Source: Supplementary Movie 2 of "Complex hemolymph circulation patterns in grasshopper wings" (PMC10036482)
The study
The authors inject fluorescent particles into the abdomen of live, resting adult American bird grasshoppers (Schistocerca americana), film them by high-speed fluorescence microscopy, and track them to measure hemolymph movement in the wings and body. The insect is restrained with modeling clay, with its wings spread flat between glass slides.

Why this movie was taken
It covers the leading edge and membrane regions of the forewing, one of several wing areas filmed in turn. Bright dots are neutrally buoyant polystyrene particles (3 and 6 µm), shown in greyscale; some particles may be stuck to tissue. There are two side-by-side views, each with the wing tip to the left and the wing base/body to the right. Labels name the costa, subcosta and radius veins; the boxes on the wing drawings show the location. Red arrows were added by the authors. Both views: recorded at 40 frames per second, playback 30, 497 frames, pixel 3.92 µm (printed). Scale bars 600 µm (left) and 400 µm (right). No running clock; the file may repeat or hold frames.

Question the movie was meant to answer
How and where do the particles move in this part of the wing over time?

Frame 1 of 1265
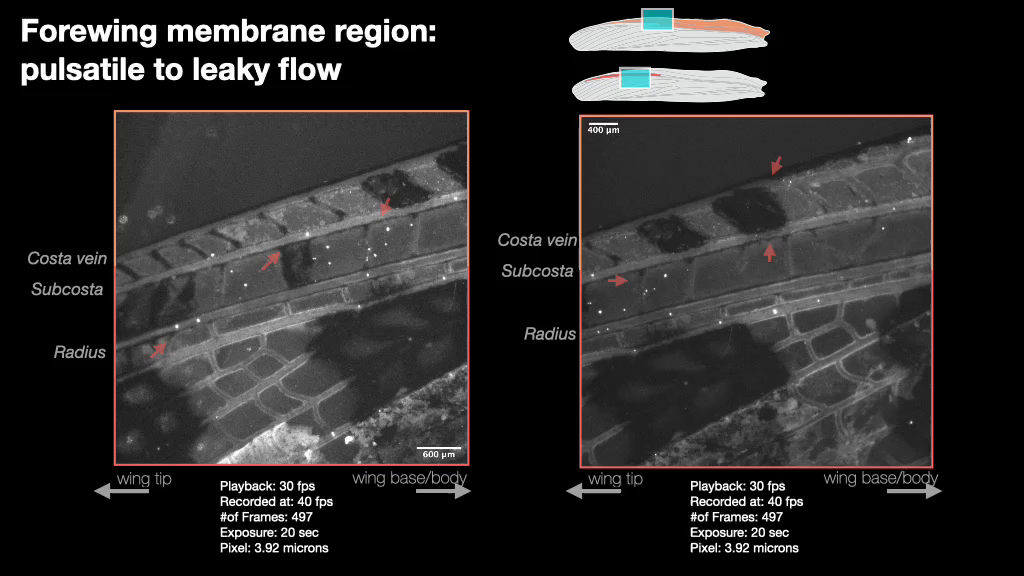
The forewing of this grasshopper is a living, perfused organ: two thin cuticle sheets stiffened by tubular veins that carry hemolymph, and usually tracheae and nerves as well. Insect circulation is open. In many insects, the dorsal vessel, thoracic wing hearts and body pumping together drive hemolymph out along the leading edge and back through trailing veins, supplying the wing's living epidermis and sensory organs and keeping its cuticle hydrated. Here the costa, subcosta and radius run along the leading edge, joined by cross-veins, with a finer vein mesh behind the radius. The particles test whether hemolymph stays in these tubes or also passes between the sheets, and whether it pulses or seeps.

Tracers have already travelled from the abdomen to this part of the wing. Some lie along veins, including the radius, but many are scattered across the broad membrane between subcosta and radius, and a few in the costal strip. This suggests that the two sheets are not fully fused there, leaving a space open to hemolymph. The dark patches are probably pigmented spots that mask fluorescence, so missing particles there need not mean missing hemolymph. One frame cannot separate drifting particles from stuck ones, or show direction or pulsation.

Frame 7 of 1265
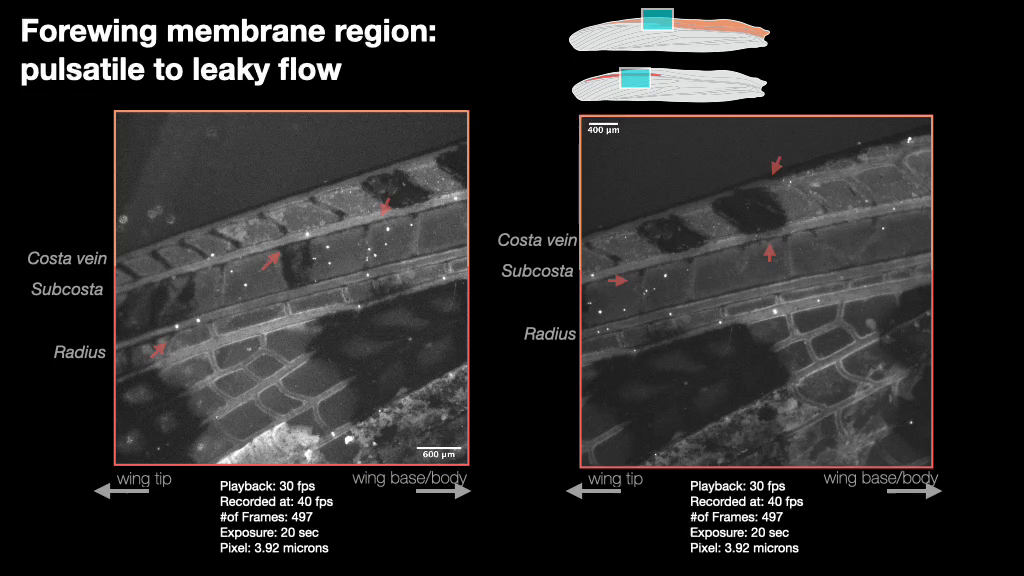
The hemolymph's movement cannot be judged yet. Both views are a held picture, in which even the fine image grain is frozen, so the unmoving tracers between subcosta and radius, along the radius and in the costal strip report neither a pause in flow nor adhesion to tissue.

What the still does show is where particles have got to: inside tubular veins and also in the broad space between subcosta and radius. In other insects, wing hemolymph often moves in surges separated by pauses. Tracers that later move together would mark spaces open to flow, while those that stay put through a surge are probably stuck.

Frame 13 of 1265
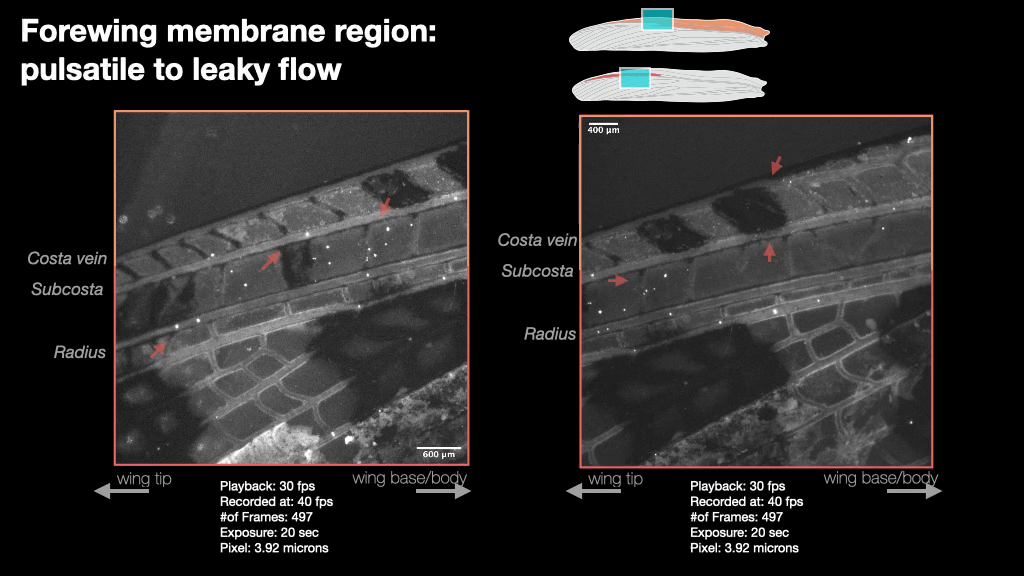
The hemolymph still gives no information about its motion, because both views remain a held picture and no recorded time has passed. No speed limit or pressure phase can be drawn from the unchanged tracers.

The arrangement is informative, though. In the base-side view, a small cluster of tracers sits beside a cross-vein that runs from the subcosta toward the radius. That is a natural place for particles to collect if hemolymph passes from a leading vein into the space between the cuticle sheets, although a still picture cannot show that route in use.

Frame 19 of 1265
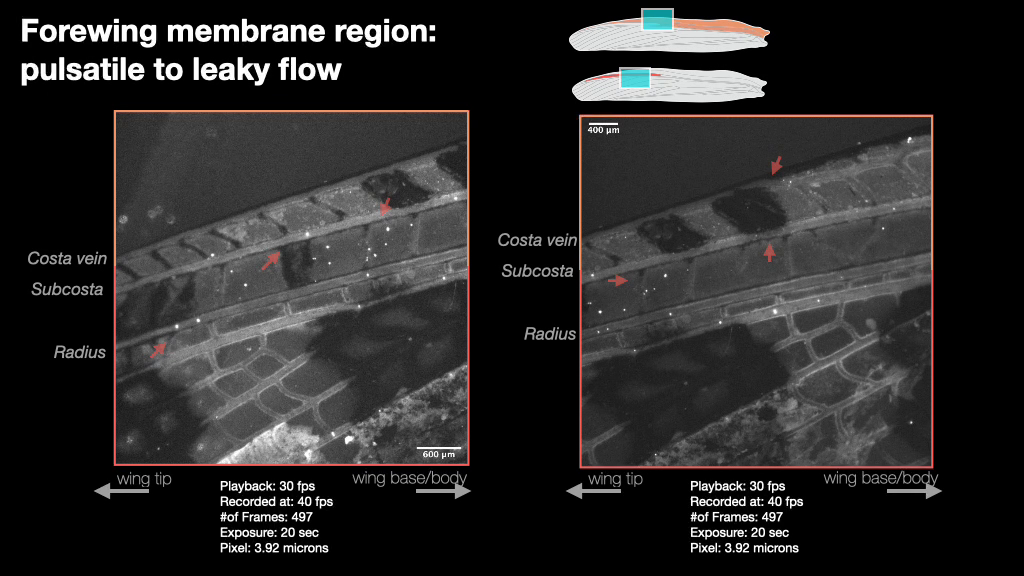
The hemolymph remains unreadable in time: the same held picture continues in both views, so the unchanged spacing of vein and membrane tracers sets no limit on flow and does not mean the veins are between pulses.

The tracers between subcosta and radius and those along the radius lie in neighbouring spaces that could be driven together or separately. Comparing them will be worthwhile only once the recording runs.

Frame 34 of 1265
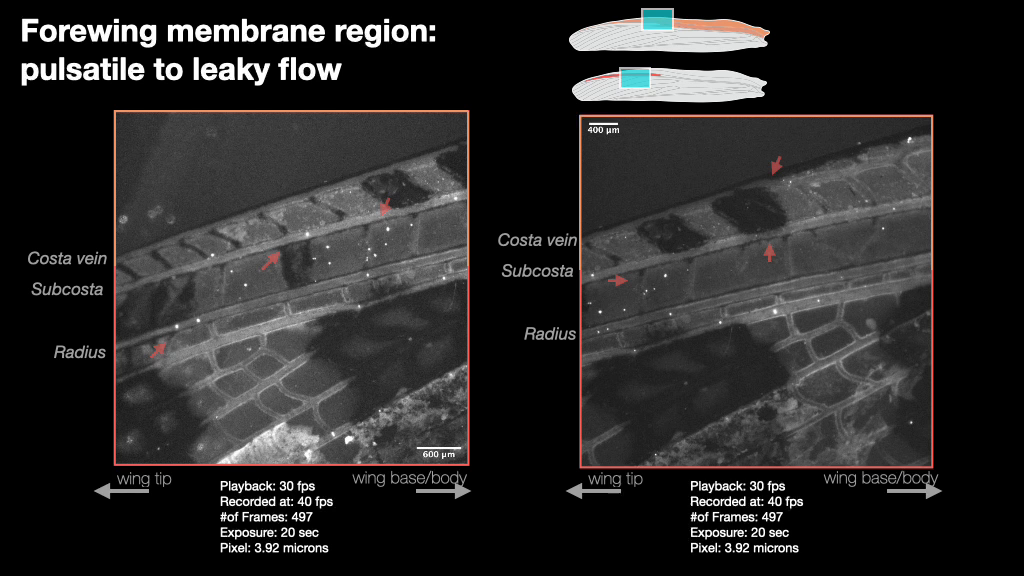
The hemolymph shows nothing new, because both views are still held. The base-side cluster, its neighbours toward the wing tip, the particles along the radius and the tip-side tracers keep exactly the same places.

Even in a running recording, staying put would not prove adhesion: particles of 3 to 6 µm diffuse too little in a second to be seen, so free ones in resting fluid would look just as still. A surge is needed to separate free tracers from stuck ones.

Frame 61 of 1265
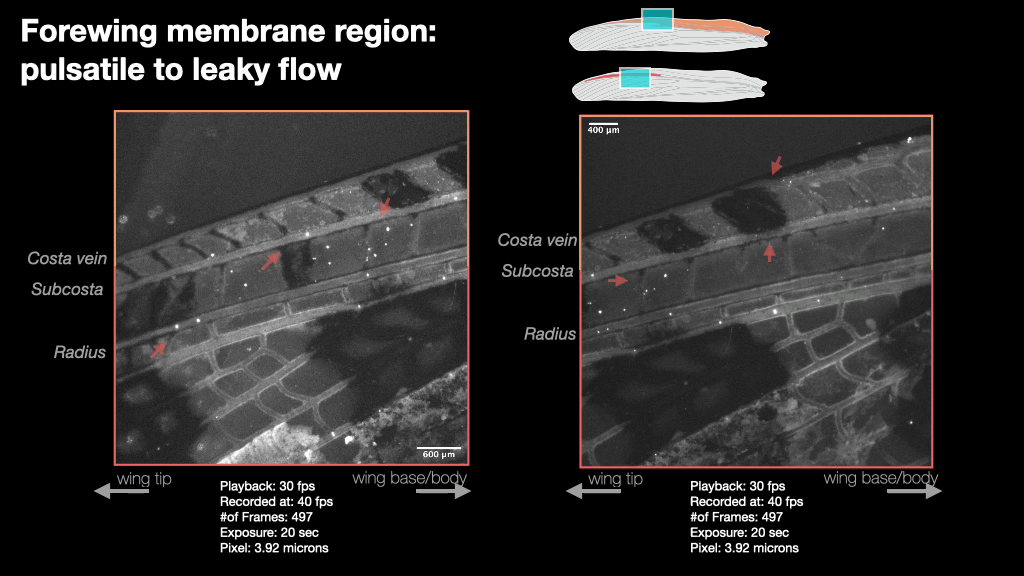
The hemolymph's behaviour is still hidden, since both views remain the same held picture. The fixed tracers therefore cannot show that heartbeats passed without advancing them, or that a pulse was damped before reaching this part of the wing.

The heart rate gives a useful yardstick for later. In this species, pericardial compressions accompanying the heartbeat run at about 0.8-1.0 per second [PMC2672055]. Leading-edge surges at that rate would point toward the dorsal vessel, while slower ones would suggest another pump or summed beats.

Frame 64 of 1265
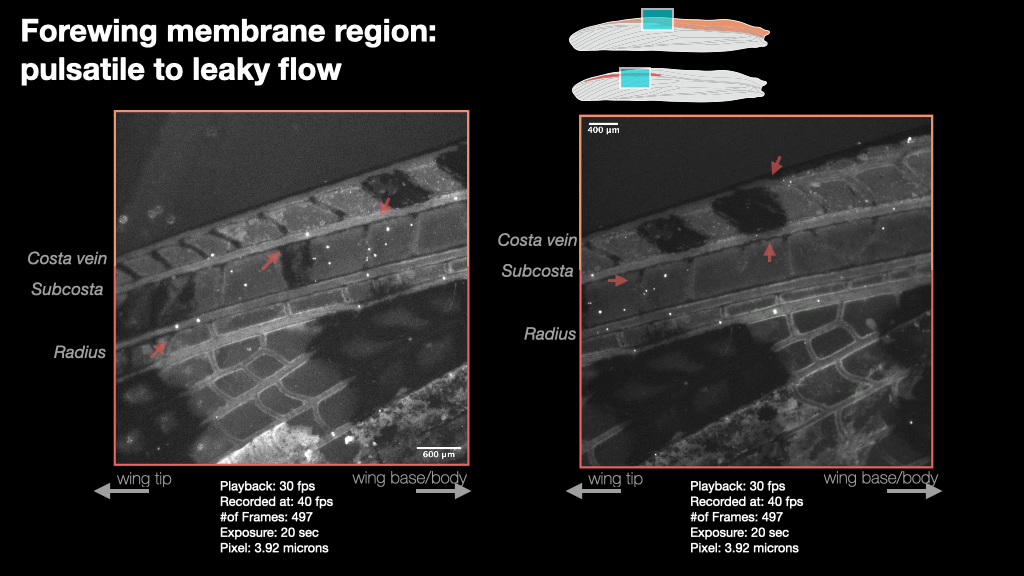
The base-side hemolymph is only now being observed over time: the image grain in that view starts to change, so its recording begins here, while the tip-side view is still held. Only a frame or two of recorded time (about 0.05 s or less) has passed, and the base-side cluster, the radius particles and those beside the costal pigment patch are at their starting positions.

An interval this short can neither show nor exclude flow of the speeds likely in a wing.

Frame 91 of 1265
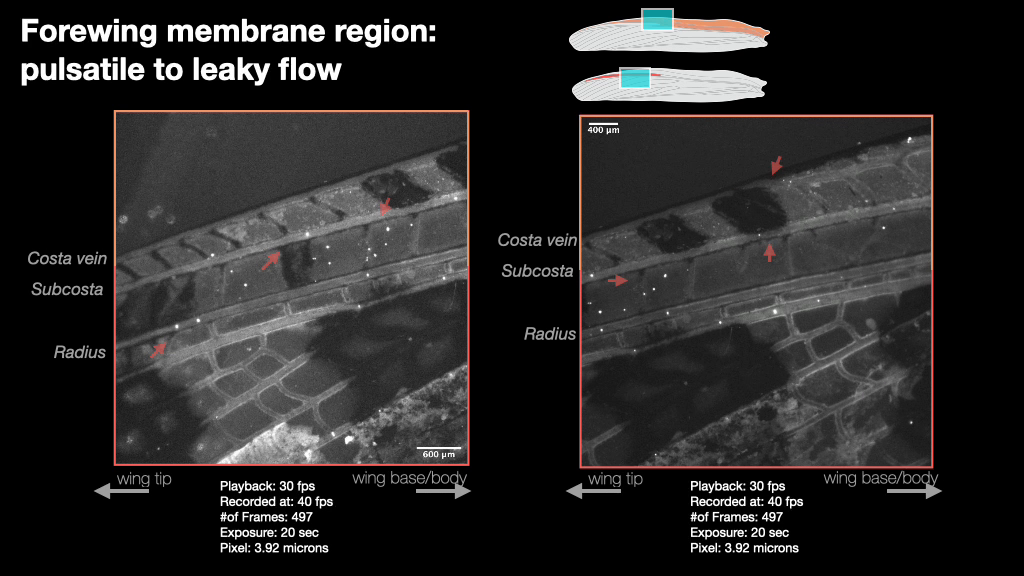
The base-side hemolymph is creeping in opposite directions in neighbouring spaces during the first 0.7 s recorded. Tracers along the radius slip about 50-100 µm toward the wing tip, while a tracer in the subcosta backs about 40 µm toward the base, both near or below 0.15 mm/s. A two-way creep of this kind could be the slow recoil after a pulse that came before the recording, but the start of the movement was not filmed.

The small cluster between subcosta and radius is loosening too. One member leaves along the line of the cross-vein toward the radius, moving about 55 µm, while the brightest membrane tracer beside it and the brightest spots on the radius stay put. Hemolymph therefore moves between the cuticle sheets as well as in the tubes, and some tracers are probably lodged. The tip-side view is still held.

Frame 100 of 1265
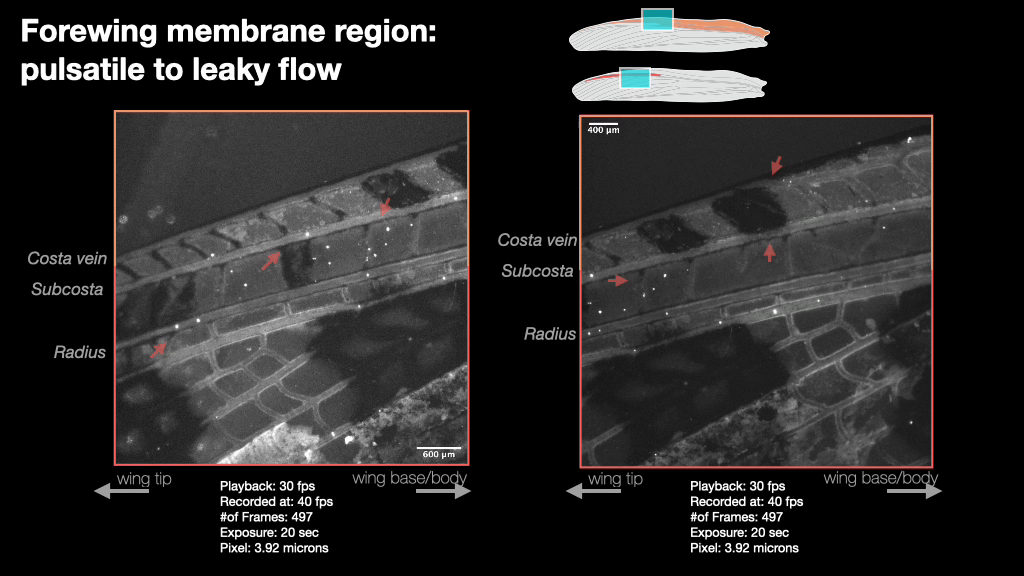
The base-side hemolymph keeps creeping over this 0.23 s step, too little to see easily but in the same directions. Tracers near the wing-tip end of the radius advance a further 20-30 µm or so toward the tip, and the loosened cluster member continues toward the radius by about 20 µm. The brightest membrane and radius spots hold.

The persistence of direction favours real flow over flicker. It is slow and smooth, as expected of fluid draining between pressure pulses or seeping through a high-resistance space between the sheets. The still tip-side view remains a held picture.

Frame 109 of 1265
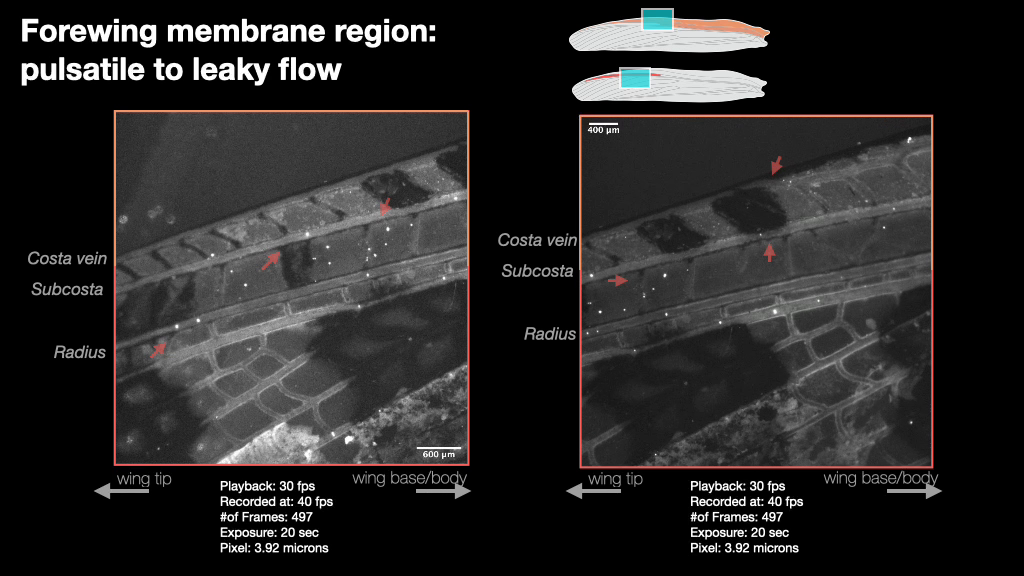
The base-side hemolymph still seeps, with no pulse in this 0.23 s. The separated cluster member has now clearly split from its companion and lies farther along the line toward the radius, travelling at about 0.09 mm/s. Radius tracers near the wing-tip end continue tipward at a similar rate, and the outermost is close to leaving the view.

The two streams are slow and steady, while other membrane tracers nearby barely move. Membrane flow thus seems to follow the cross-vein path rather than sweep the whole space. The tip-side view is still held.

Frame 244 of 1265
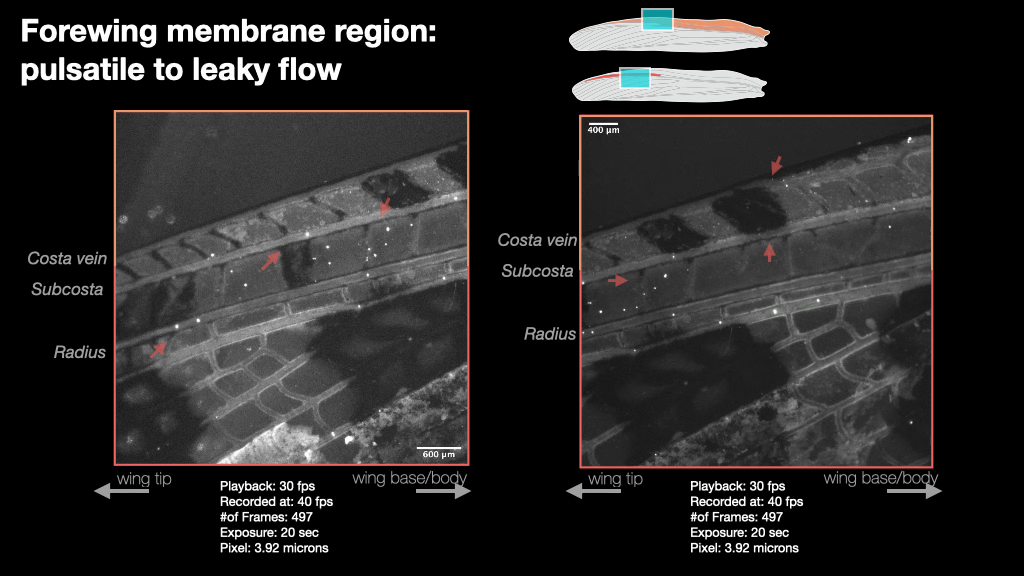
A pressure pulse drives hemolymph outward along the leading edge of the base-side view. After about 1.2 s more of slow creep, a tracer in the subcosta shoots about 1.35 mm toward the wing tip in roughly 1.3 s, peaking near 1.8 mm/s, and its neighbour toward the base advances about 0.5 mm. A tracer in the costa moves tipward in the same surge. All three then slip back by 0.1-0.2 mm, so the stroke is strongly asymmetric and leaves a net tipward gain.

The radius answers in the opposite sense: the tracer there that had crept tipward turns as the pulse starts and moves about 220 µm baseward, ending slightly after the subcosta stops. Outflow in the leading veins and return in the radius thus look coupled.

Between them the membrane responds weakly. Its brightest tracer rocks about 40 µm baseward and stays nearly in place, while the cluster member finishes a move of about 170 µm to near the radius. The tip-side view is still held.

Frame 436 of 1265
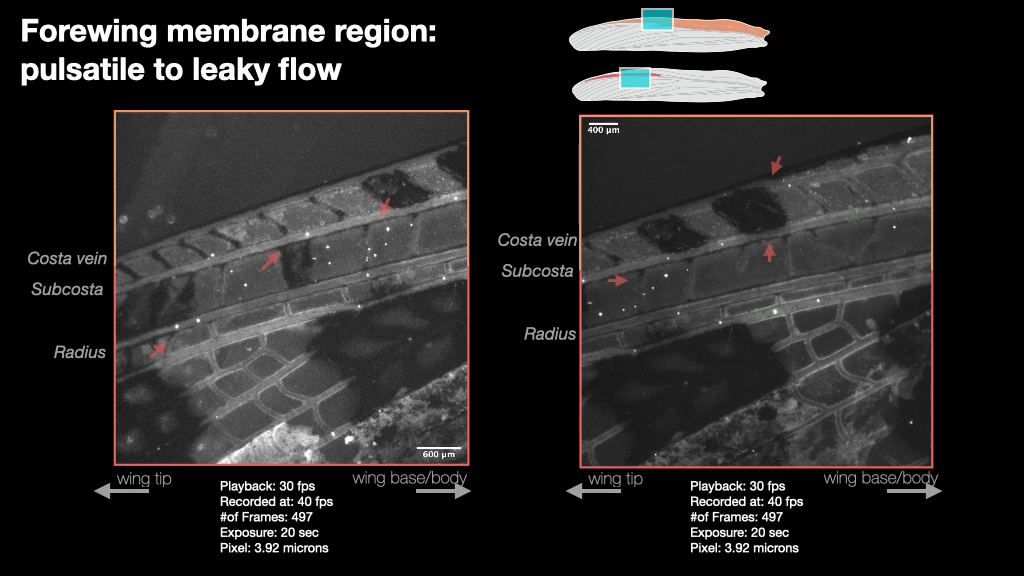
A second pulse sends hemolymph tipward along the costa and subcosta of the base-side view, starting about 3.7 s after the first. The costal tracer runs about 0.95 mm and the rear subcostal tracer about 1.0 mm in 1.2 s. The leading subcostal tracer goes about 0.4 mm, reaches the mouth of the cross-vein and halts there while the one behind is still moving. As the pulse ends all of them slide back: the costal tracer by about 0.26 mm, the subcostal pair by 0.3-0.45 mm.

The radius again runs in antiphase, about 250 µm baseward in the pulse and about 120 µm tipward afterward. Each cycle has so far left this tracer a little nearer the base, which fits a return path.

In the membrane the brightest tracer is rocked about 70 µm baseward and then drifts back. It is therefore nearly trapped but mechanically coupled to the pulse, unlike the brightest spots on the radius, which stay fixed and are probably stuck. The tip-side view is still held.

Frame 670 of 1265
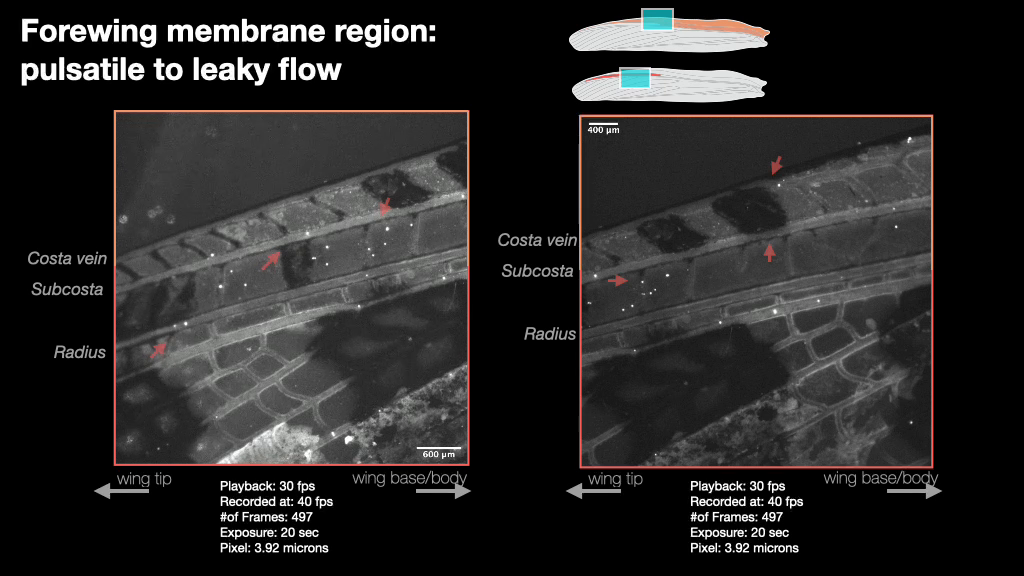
Hemolymph now carries tracers out of a vein into the membrane. In the base-side view a third pulse, again about 3.7 s after the last, drives the leading subcostal tracer to the cross-vein, down it and about 0.37 mm into the cluster between subcosta and radius. A second tracer follows within about 0.5 s, then recoils about 80 µm back toward the subcosta. The costal tracer runs about 0.9 mm tipward, and the radius tracer goes baseward again.

A bright membrane tracer nearer the tip first edges about 70 µm toward the radius, then after the pulse sweeps about 0.25 mm tipward in about 1 s, while other neighbours stay put. The leading vein thus feeds the space between the sheets in bursts, and slower drift moves particles on.

The base-side recording then ends and holds. After a short gap the tip-side one begins, catching the end of a pulse. Its subcostal tracer finishes a tipward move and recoils about 0.3 mm, while the rear tracer of a pair in the radius goes briefly baseward and then about 0.3 mm tipward toward the other.

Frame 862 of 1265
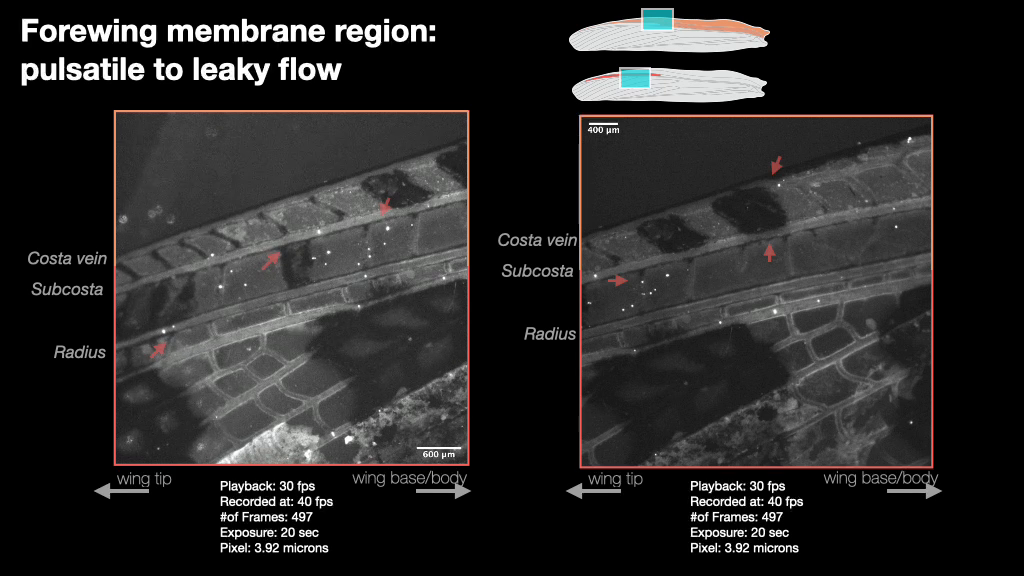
The tip-side hemolymph goes through a full pulse and recovery. For about 1.4 s the subcostal tracer creeps baseward and the radius tracers drift tipward. Then the subcosta surges: its tracer runs about 0.67 mm tipward in 1.0 s, at up to 0.9 mm/s, and afterwards backs about 0.13 mm.

The radius reverses with it. Its two tracers are pushed baseward, the front one by about 120 µm, until they overlap, and then separate as the front one creeps about 0.18 mm tipward over the next 2.3 s. So the radius here moves to and fro in antiphase with the subcosta, and the tipward displacement seen now is the slow half of that cycle.

The membrane moves much less. One tracer shifts about 70 µm, mostly toward the radius and during the pulse, another drifts about 50 µm tipward after it, and several stay fixed. The base-side view is held and adds nothing.

